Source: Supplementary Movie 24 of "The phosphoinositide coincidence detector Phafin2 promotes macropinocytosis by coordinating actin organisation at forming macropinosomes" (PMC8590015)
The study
The authors study Phafin2, a protein with a PH and a FYVE domain, in cultured human cells, and test what it does in macropinocytosis, the uptake of extracellular fluid into large vesicles, and how it relates to the actin cytoskeleton.

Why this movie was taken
It is part of the tests of Phafin2 placed at the plasma membrane on demand. Cells carry Phafin2-mCherry-SspB and the membrane anchor Venus-iLID-CAAX, which bind each other under blue light (the microscope's FITC channel). Green is labelled Phafin2 (membrane recruited); red is Lifeact, an actin filament marker. A printed label gives the state: DARK (before light-induced recruitment) or LIGHT. Single panel, live imaging, printed clock from 0 to 1515 s, about 15 s per frame (worked out from the clock). No scale is given. The cells are probably hTERT-RPE1 (retinal pigment epithelium), but the cell line is not stated for this movie. The movie's own description is missing; it was identified from the file order and labels.

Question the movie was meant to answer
Do cell shape, the cell edge and the actin cytoskeleton differ before and after Phafin2 is recruited to the plasma membrane by light, and if so how?

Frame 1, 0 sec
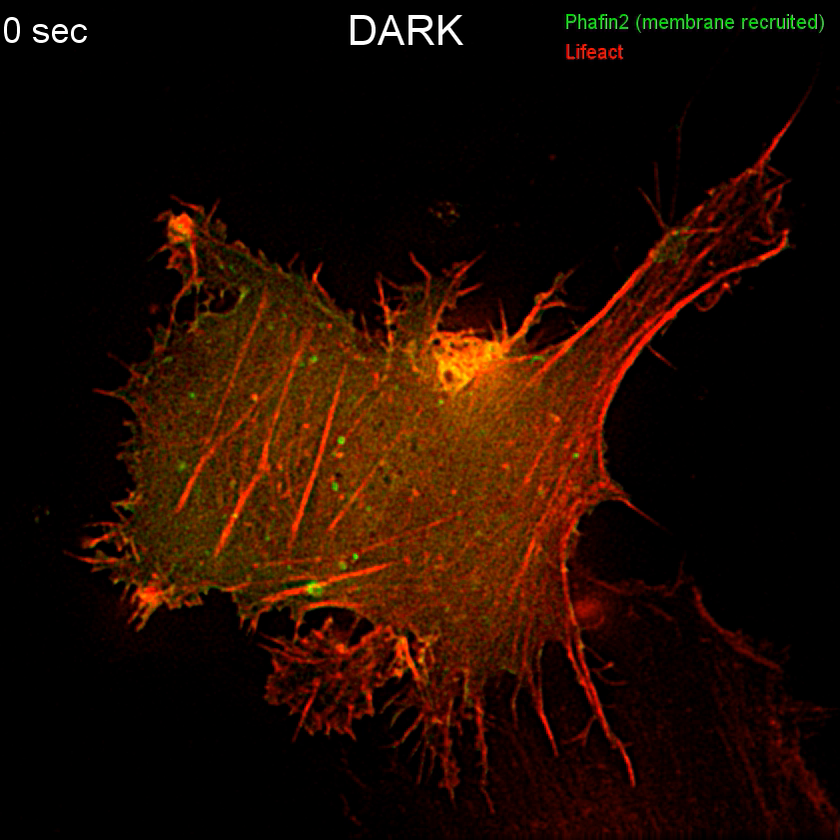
The movie follows one spread, adherent cell whose shape is set by its actin. Contractile stress fibres pull on adhesions, while actin polymerisation at the edge builds protrusions and ruffles, some of which can close into fluid-filled macropinosomes. Phafin2 normally binds phosphoinositides through its PH and FYVE domains; other work places it on endosomes and on newly formed macropinosomes. Here, blue light should make iLID on the CAAX-anchored membrane protein capture the SspB tag, bringing Phafin2 to the plasma membrane without the usual lipid cue. The test is whether its presence there is enough to change actin and the edge.

In the dark, Phafin2 is mostly diffuse through the cell, with a few puncta and small rings, probably endosomes, and no continuous enrichment along the edge. Lifeact marks straight stress fibres across the body and thick bundles bordering a long extension and its concave flank, a sign of tension. The rest of the margin carries spikes and branched fibres, either filopodia or retraction fibres, and a lacy actin-rich lobe. One actin-dense patch at the edge surrounds dark holes and also holds Phafin2, perhaps a ruffle forming macropinosomes, although local thickness would raise both signals. A neighbour shows Lifeact but little Phafin2. One frame cannot tell which edges are advancing.

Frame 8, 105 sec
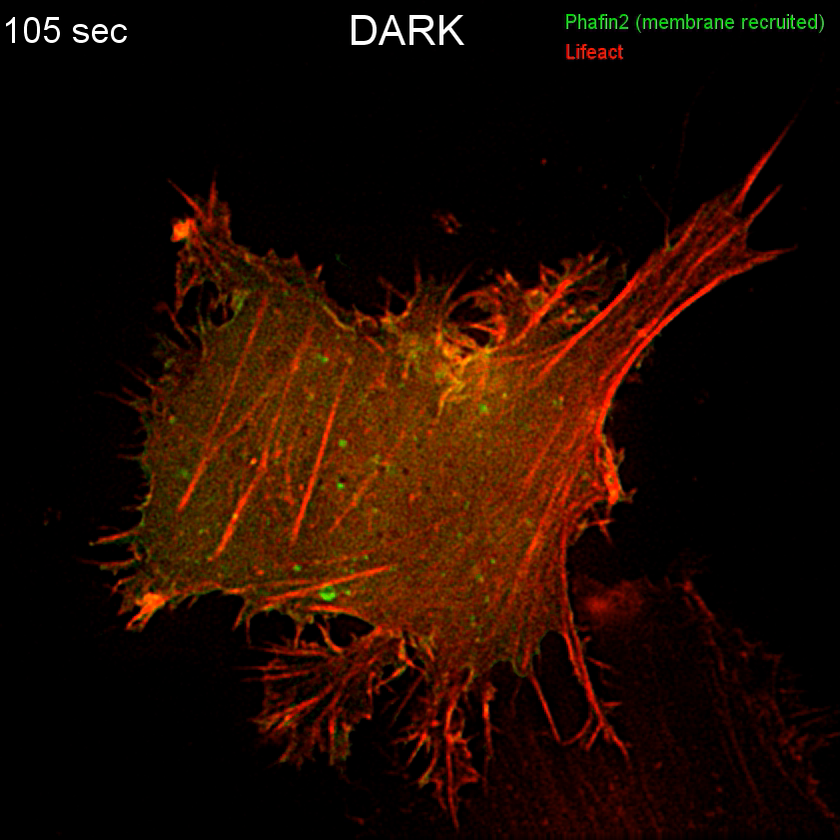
The cell remodels its edge within tens of seconds while its internal contractile framework holds, so the margin is already active before any light-driven recruitment. The straight stress fibres barely move, as expected of bundles held by stable adhesions. Beside the base of the long extension, the dense actin patch loosens into strands, and the margin next to it grows from a branched spike into a lacy, looping protrusion by 105 s. The lower margin also advances: the lacy lobe fans further out, and the spikes beside it broaden into a second lacy fan. On the concave flank, a single spike gives way to a small folded ruffle. All suggest local bursts of branched actin assembly, probably Arp2/3-driven. Elsewhere the edge withdraws: the extension's lacy tip narrows to tapered spikes, and the left margin pulls in slightly.

Phafin2 remains diffuse, with no continuous rim. Its signal in the patch fades along with Lifeact, which favours thick, folded cytoplasm over specific recruitment there. One Phafin2-positive ring near the lower edge persists, probably an endosome or macropinosome, but its formation was not seen. Any light effect must therefore exceed this baseline ruffling.

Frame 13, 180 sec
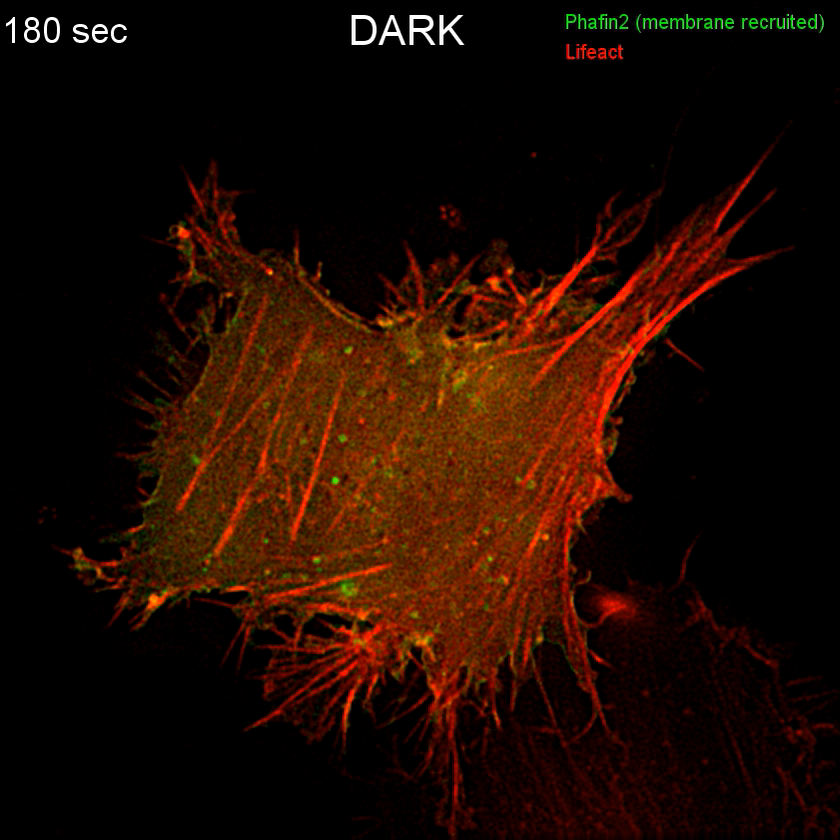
The cell is still in the dark, and its edge keeps turning over while the central stress fibres hold, with actin shifting from lacy sheets toward bundles. In the lower lobe, the broad meshwork opens into straight spikes that converge on a Lifeact-rich base, mostly by 150 s. Probably the branched network disassembles and membrane withdraws around bundled filaments, though new bundling could add to this. The extension also splits into separate tapered bundles near its tip, and the upper-left margin draws into smoother concave arcs, consistent with contractile tension between adhesions. Growth continues locally: a small folded protrusion pushes out from the lower-left corner, and loops beside the extension give way to a thick, branched bundle. The concave-flank ruffle collapses into a short pointed spike.

Phafin2 still forms no continuous rim. Its vesicle near the lower edge is a clear ring at 135 s, then dims and blurs, through either Phafin2 loss or movement out of focus.

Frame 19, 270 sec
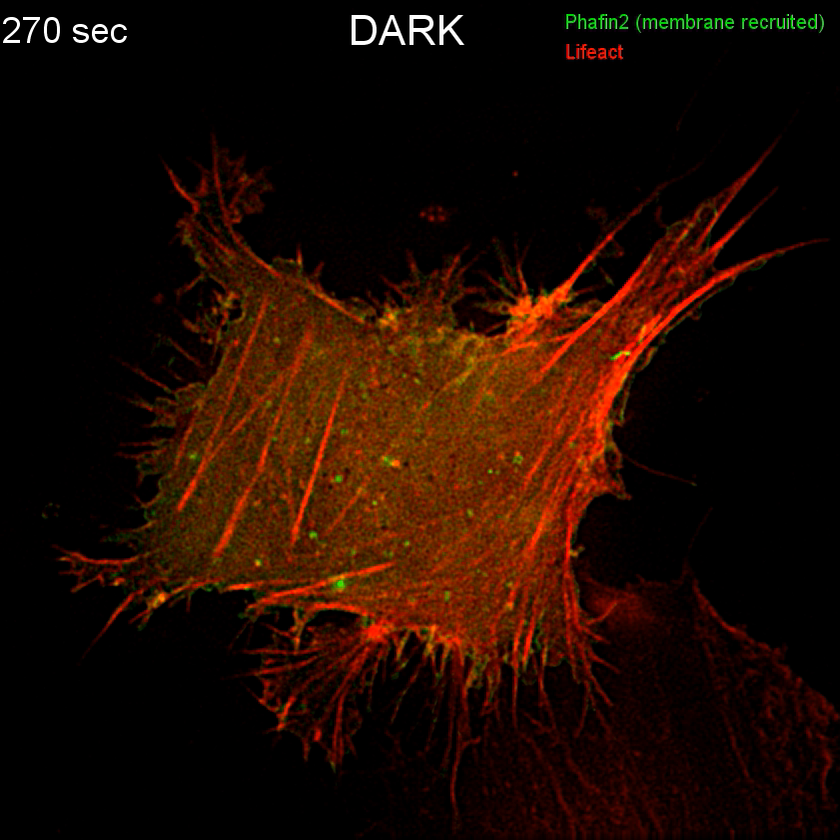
Still without recruitment, the cell gathers edge actin into compact foci with radiating spikes, while the central stress fibres hold. Beside the extension's base, loops and the branched bundle collapse between about 225 and 240 s into a dense, star-like Lifeact cluster that persists to 270 s. Myosin may be pulling bundles together there, although fresh actin assembly could also build it. The lower lobe keeps its dense base and spikes; next to it, a thick actin column gives way to a row of finer spikes with cytoplasm between them, so this margin fills in rather than simply retracting. The upper-left corner extends a small lacy fan, while the lower-left folded protrusion resolves into tapered spikes.

Phafin2 outlines parts of the margin only faintly and in patches. Its vesicle near the lower edge brightens again and looks more compact by 270 s, making permanent Phafin2 loss unlikely; it may have shrunk or moved back into focus.

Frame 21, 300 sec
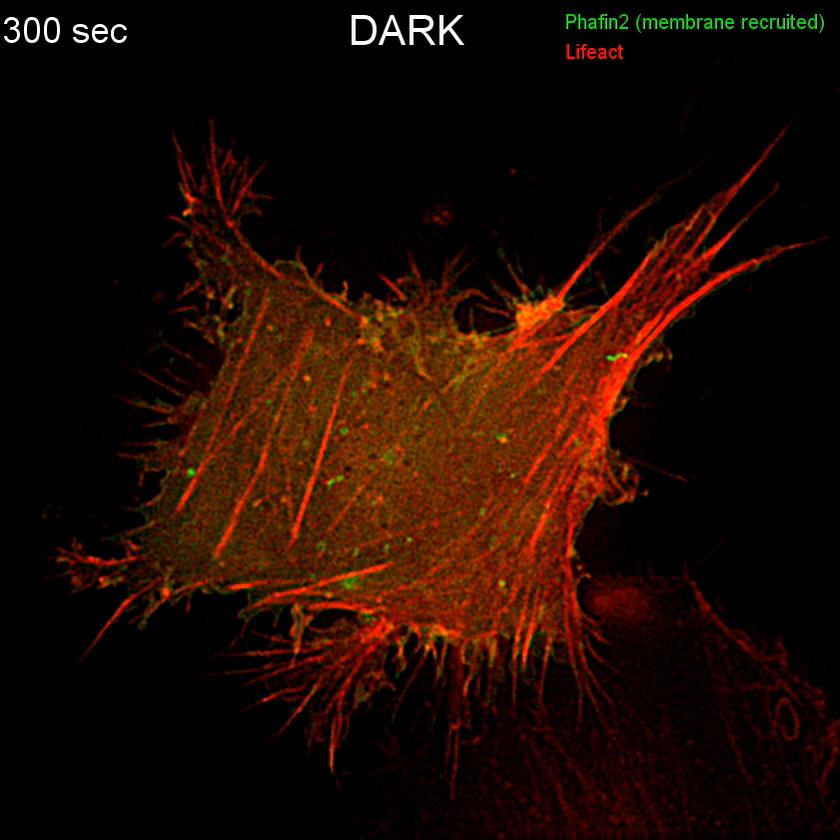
Still without recruitment, the cell strips sheet-like actin from some protrusions while folding new ruffles elsewhere. The lower lobe loses its lacy outer fringe by 285 s, leaving straight Lifeact spikes, and the upper-left fan follows by 300 s. Branched networks probably disassemble as membrane draws back around bundled filaments. The star-like cluster also tightens and loses several spikes, supporting inward gathering, though it does not show whether myosin drives it. On the concave flank, by contrast, the pointed protrusion becomes a curled, looping ruffle, but no sealed macropinosome is visible.

Along the upper margin, Phafin2 and Lifeact both strengthen in irregular folds, again compatible with thicker, folded cytoplasm. Phafin2 puncta shift between frames, as expected of mobile endosomes, while a short Phafin2-rich tubule-like structure beside the thick flank bundle stays put. The vesicle near the lower edge blurs again, so its compaction at 270 s was more likely focus than shrinkage. The stress fibres hold.

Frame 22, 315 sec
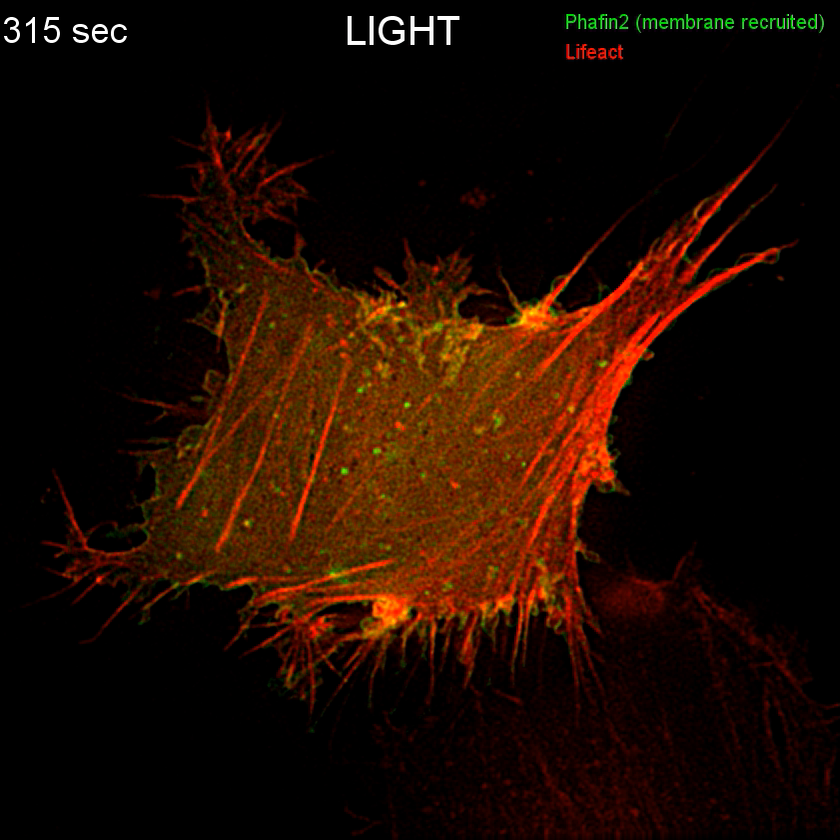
The label has just switched to light, but the cell has not yet captured Phafin2 at its surface. At the left margin Phafin2 is about 0.6 times as bright at the rim as inside the cell, the same as in the dark, and its cytoplasmic haze and puncta remain. In other cells iLID recruits SspB with a half-time of about 5 s (PMC10393062), so this frame was probably taken as illumination began. From a thin, flat cell, modest recruitment to the membranes above and below would be hard to tell from cytoplasm.

The edge nevertheless reorganises in several places at once. The lower lobe's base condenses into a dense Lifeact and Phafin2 cluster while its long spikes shorten, the concave-flank ruffle folds into a compact knot, and ruffle-like folds spread inward from the upper margin. The upper-left corner, by contrast, regrows a branched actin fan. The margins, including the neighbour's, have changed since 300 s about as much as they did over one to three minutes before, so the clock probably skips a pause at the switch. With no Phafin2 rim yet, these changes most likely came before recruitment and cannot be credited to it.

The main stress fibres hold. The Phafin2-rich tubule by the flank is gone, so it was not lastingly anchored or has left focus.

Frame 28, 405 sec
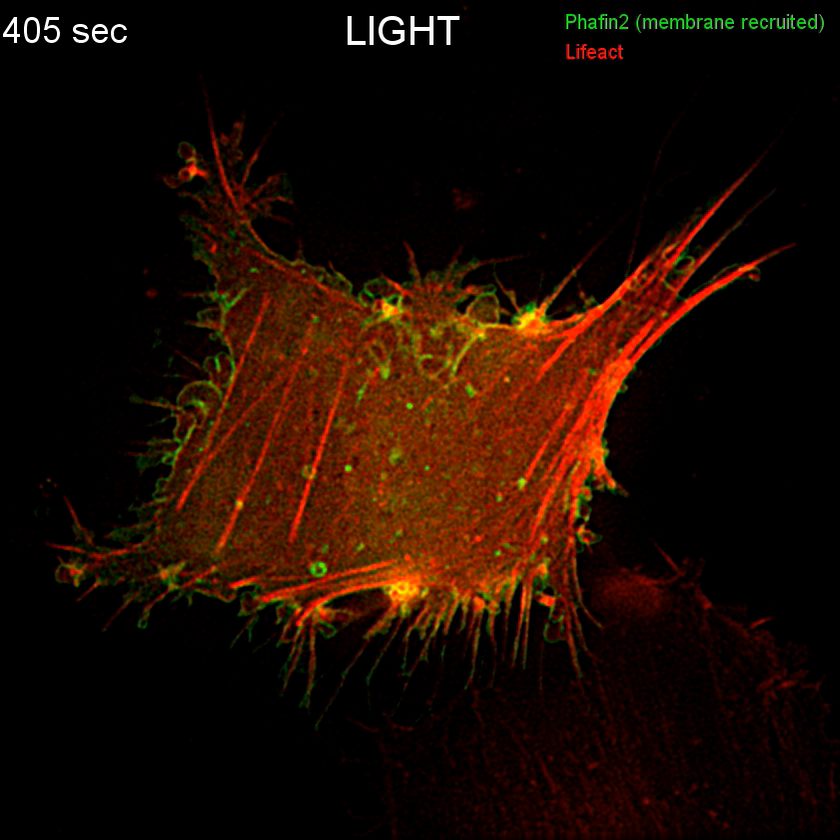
Phafin2 now accumulates at the cell surface, as expected if iLID is capturing SspB. From 330 s it increasingly outlines the left margin, the flank and even the thin spikes. At the left margin the rim rises from about 0.6 to 0.9 times the interior by 360 s and then levels off. The haze in the cell body meanwhile weakens relative to Lifeact; transfer from the cytosol explains both, whereas bleaching alone would not brighten the rim.

The edge also changes character. Along that same rim Lifeact falls from about two-thirds to half of its interior level, so the border loses actin as it gains Phafin2. Rounded loops outlined by Phafin2, many with little Lifeact inside, multiply along the left and upper margins and the concave flank. They resemble blebs, in which pressure pushes out membrane that has detached from the actin cortex. One at the upper-left tip appears by 360 s and then gains dense Lifeact, perhaps a cortex reassembling. Thin ruffles made more visible by membrane labelling remain an alternative.

Beneath the upper margin, the folds sharpen into a branched network that holds its place, so they are probably persistent membrane folds rather than travelling ruffles. The vesicle near the lower edge regains a clear ring. The main stress fibres persist, so any actin change is mainly peripheral.

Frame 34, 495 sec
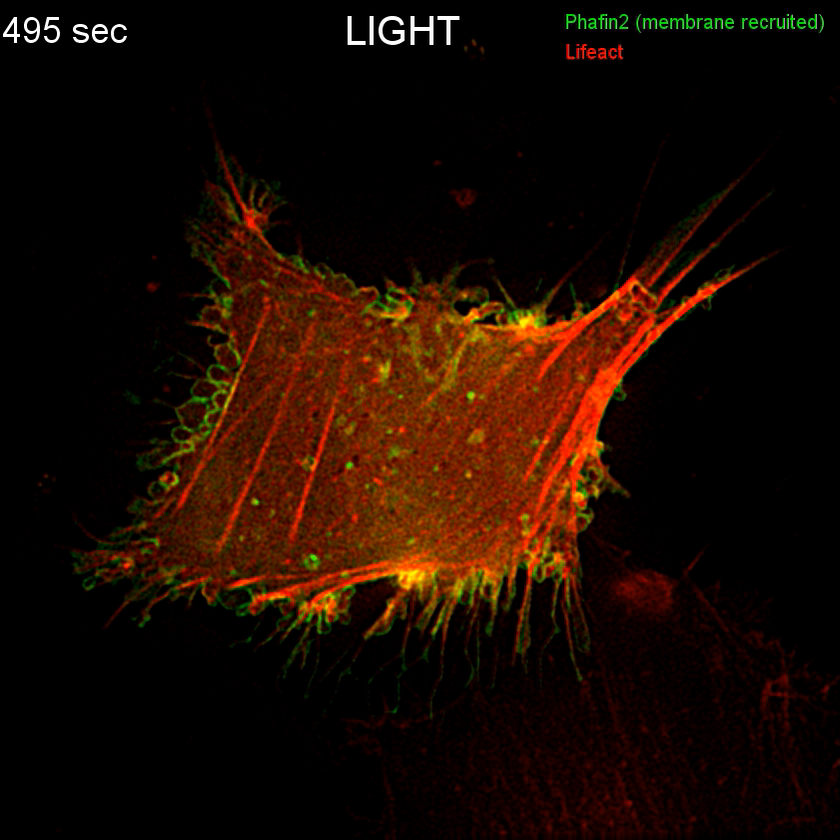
The cell's edge is now dominated by repeated, local blebbing. On the concave flank, Phafin2-outlined lobes with little Lifeact swell around 420 to 435 s, then several shrink within about a minute as Lifeact builds up in and around them, and new lobes form beside them. A loop between the bundles of the extension follows a similar course: it rounds up with a Lifeact rim, then buckles into an angular outline by 495 s. The Lifeact-rich loop at the upper-left tip is drawn in by about 480 s. This sequence favours blebs over thin ruffles; elsewhere blebs expand in 10 to 30 s, then retract over 1 to 2 min as a new cortex forms, probably pulled by myosin (PMC4632591).

Along the left margin, lobes now sit side by side, suggesting weak membrane-cortex attachment along much of that edge. Recruited Phafin2 may loosen it, but blue-light stress is not excluded. The lower lobe has withdrawn, and thin, branched Phafin2 strands, probably retraction fibres, mark where it lay.

The folds beneath the upper margin blur into broad bands without moving, while the stress fibres stay sharp, so those folds have probably shifted out of the focal plane. The main stress fibres persist, and the ringed vesicle remains.

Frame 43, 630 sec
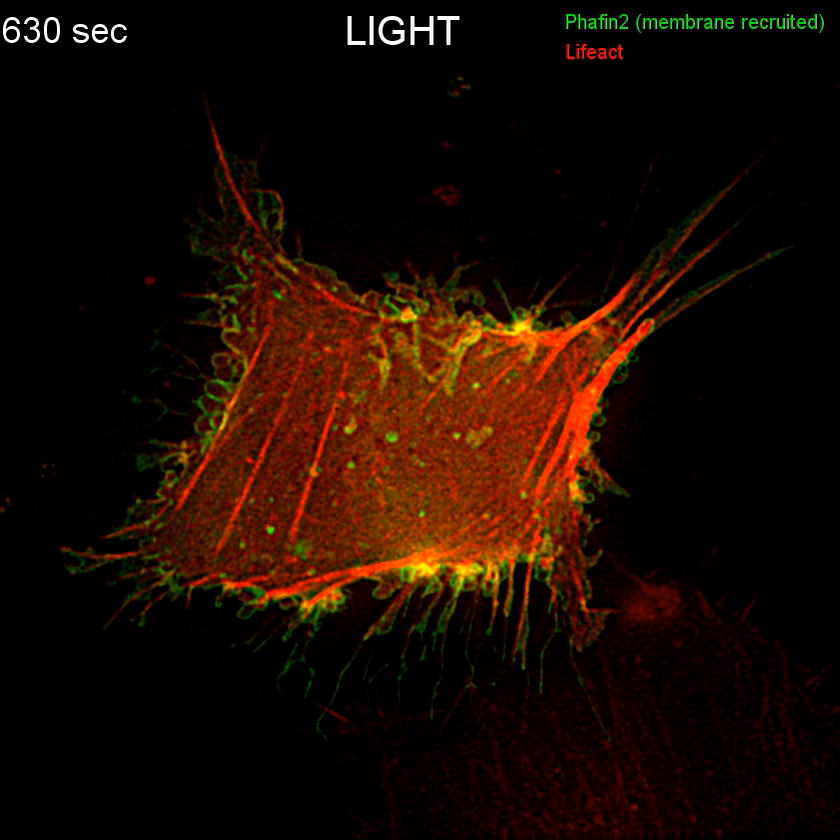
The cell keeps blebbing and is now retracting: its body covers about 8 per cent less area than at 495 s, mainly because the left side rim and corners thin and the lower margin draws in. In the extension, the bundle bordering the concave flank loses its thick Lifeact core from the outer end, gradually after about 540 s. By 630 s the core ends bluntly near the base, with only a thin Phafin2-outlined strand beyond, while the bundles along the flank itself thicken. Actin and cytoplasm are probably being pulled back by contraction, leaving a retraction fibre, though local disassembly could contribute. Small blebs now also dot the outer side of this bundle.

At the upper-left tip, the dense Lifeact node disperses by about 585 s, and a thin, Lifeact-poor veil spreads along the fibre there. In the lower-right corner, a Lifeact-containing protrusion extends toward the neighbour from about 600 s. Recruitment therefore has not abolished protrusion.

The folds beneath the upper margin sharpen again in roughly the same place, so they persist as structures. The main stress fibres persist.

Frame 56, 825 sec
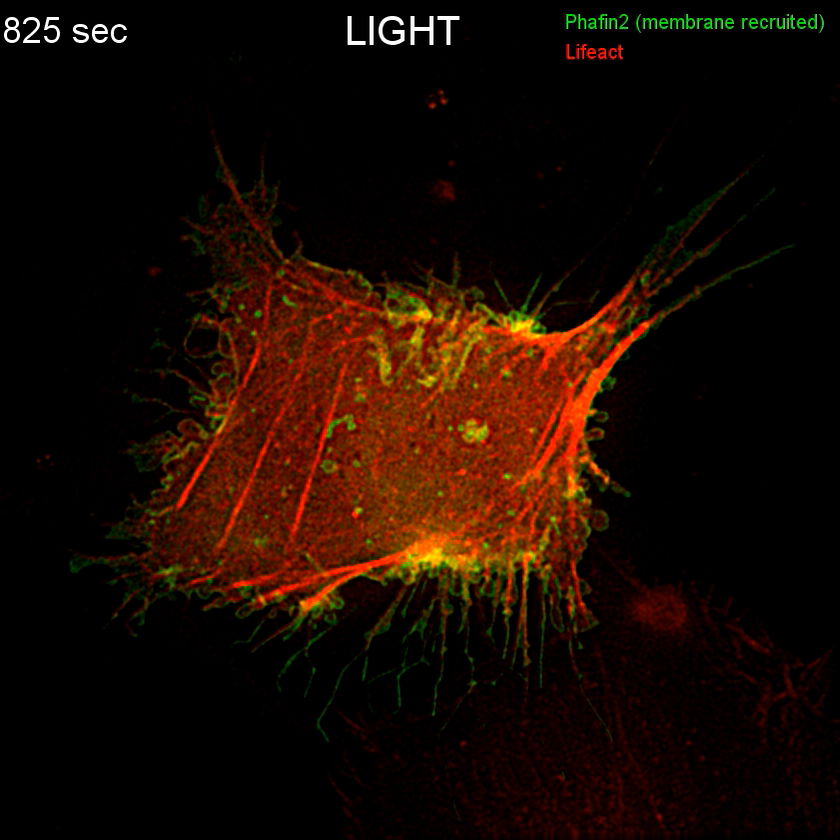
The cell keeps blebbing while its long extension loses contractile actin more widely. After the bundle bordering the flank, the other bundles now thin too: by 825 s Lifeact is weak in their outer parts, leaving strands and a thin veil outlined by Phafin2, and the upper-left fibre fades likewise. Actin withdrawal or disassembly probably outpaces detachment of the tips. The protrusion toward the neighbour narrows to spikes with blebs beside them, so that advance was transient. The cell body now shrinks little further, and its stress fibres persist.

In mid-cell, a faint Phafin2- and Lifeact-positive patch curls by 720 s, condenses by 765 s and becomes a lobed cluster by 825 s. This may be a fold or blebs on the upper surface, or clustered vesicles. Several Phafin2-lined rings and a short chain of them appear near the central stress fibres, probably endosomes or macropinosomes, though no uptake at the surface was caught.

The neighbour, with little Phafin2, keeps building branched actin spikes at its edge, strongly from about 765 s, as it has on and off throughout the light period. Light exposure has therefore not blocked protrusion there; blebs without Lifeact would be invisible in it.

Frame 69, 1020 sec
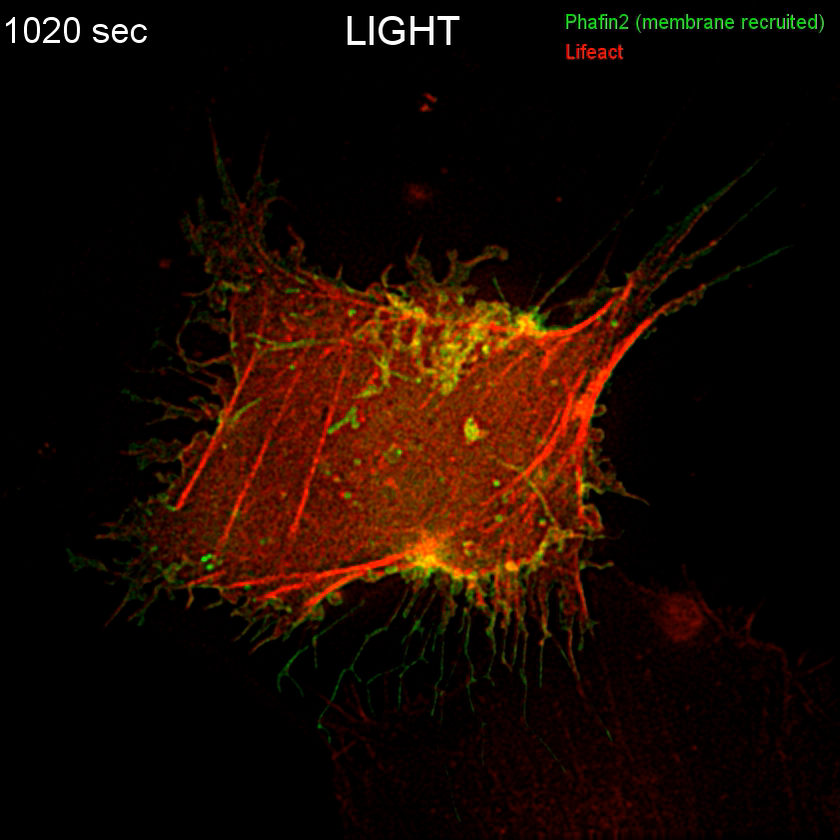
The cell changes how its edge protrudes: round blebs give way to longer, branched fingers and lacy sheets. Along the upper margin, antler-like projections with Lifeact inside a Phafin2-lined membrane lengthen from about 930 s. The left margin and concave flank also show fewer round lobes and more crooked fingers. Actin probably refills and deforms former blebs, though new branched assembly or incomplete retraction could contribute. In the lower-right corner, the margin buckles inward into a fold and leaves spikes behind.

Thin, straight Phafin2 strands cross the cell body, one near that corner from 855 s, another running from the earlier ring chain toward the upper folds by 930 s. Part of that chain may therefore be a surface fold or tubule rather than endosomes. The mid-cell cluster opens into a crown by 885 s, then tightens by 1020 s, suggesting a dorsal ruffle gathering inward; macropinosome closure is not visible.

The central stress fibres persist but look thinner and dimmer, through actin loss, bleaching or a focus change.

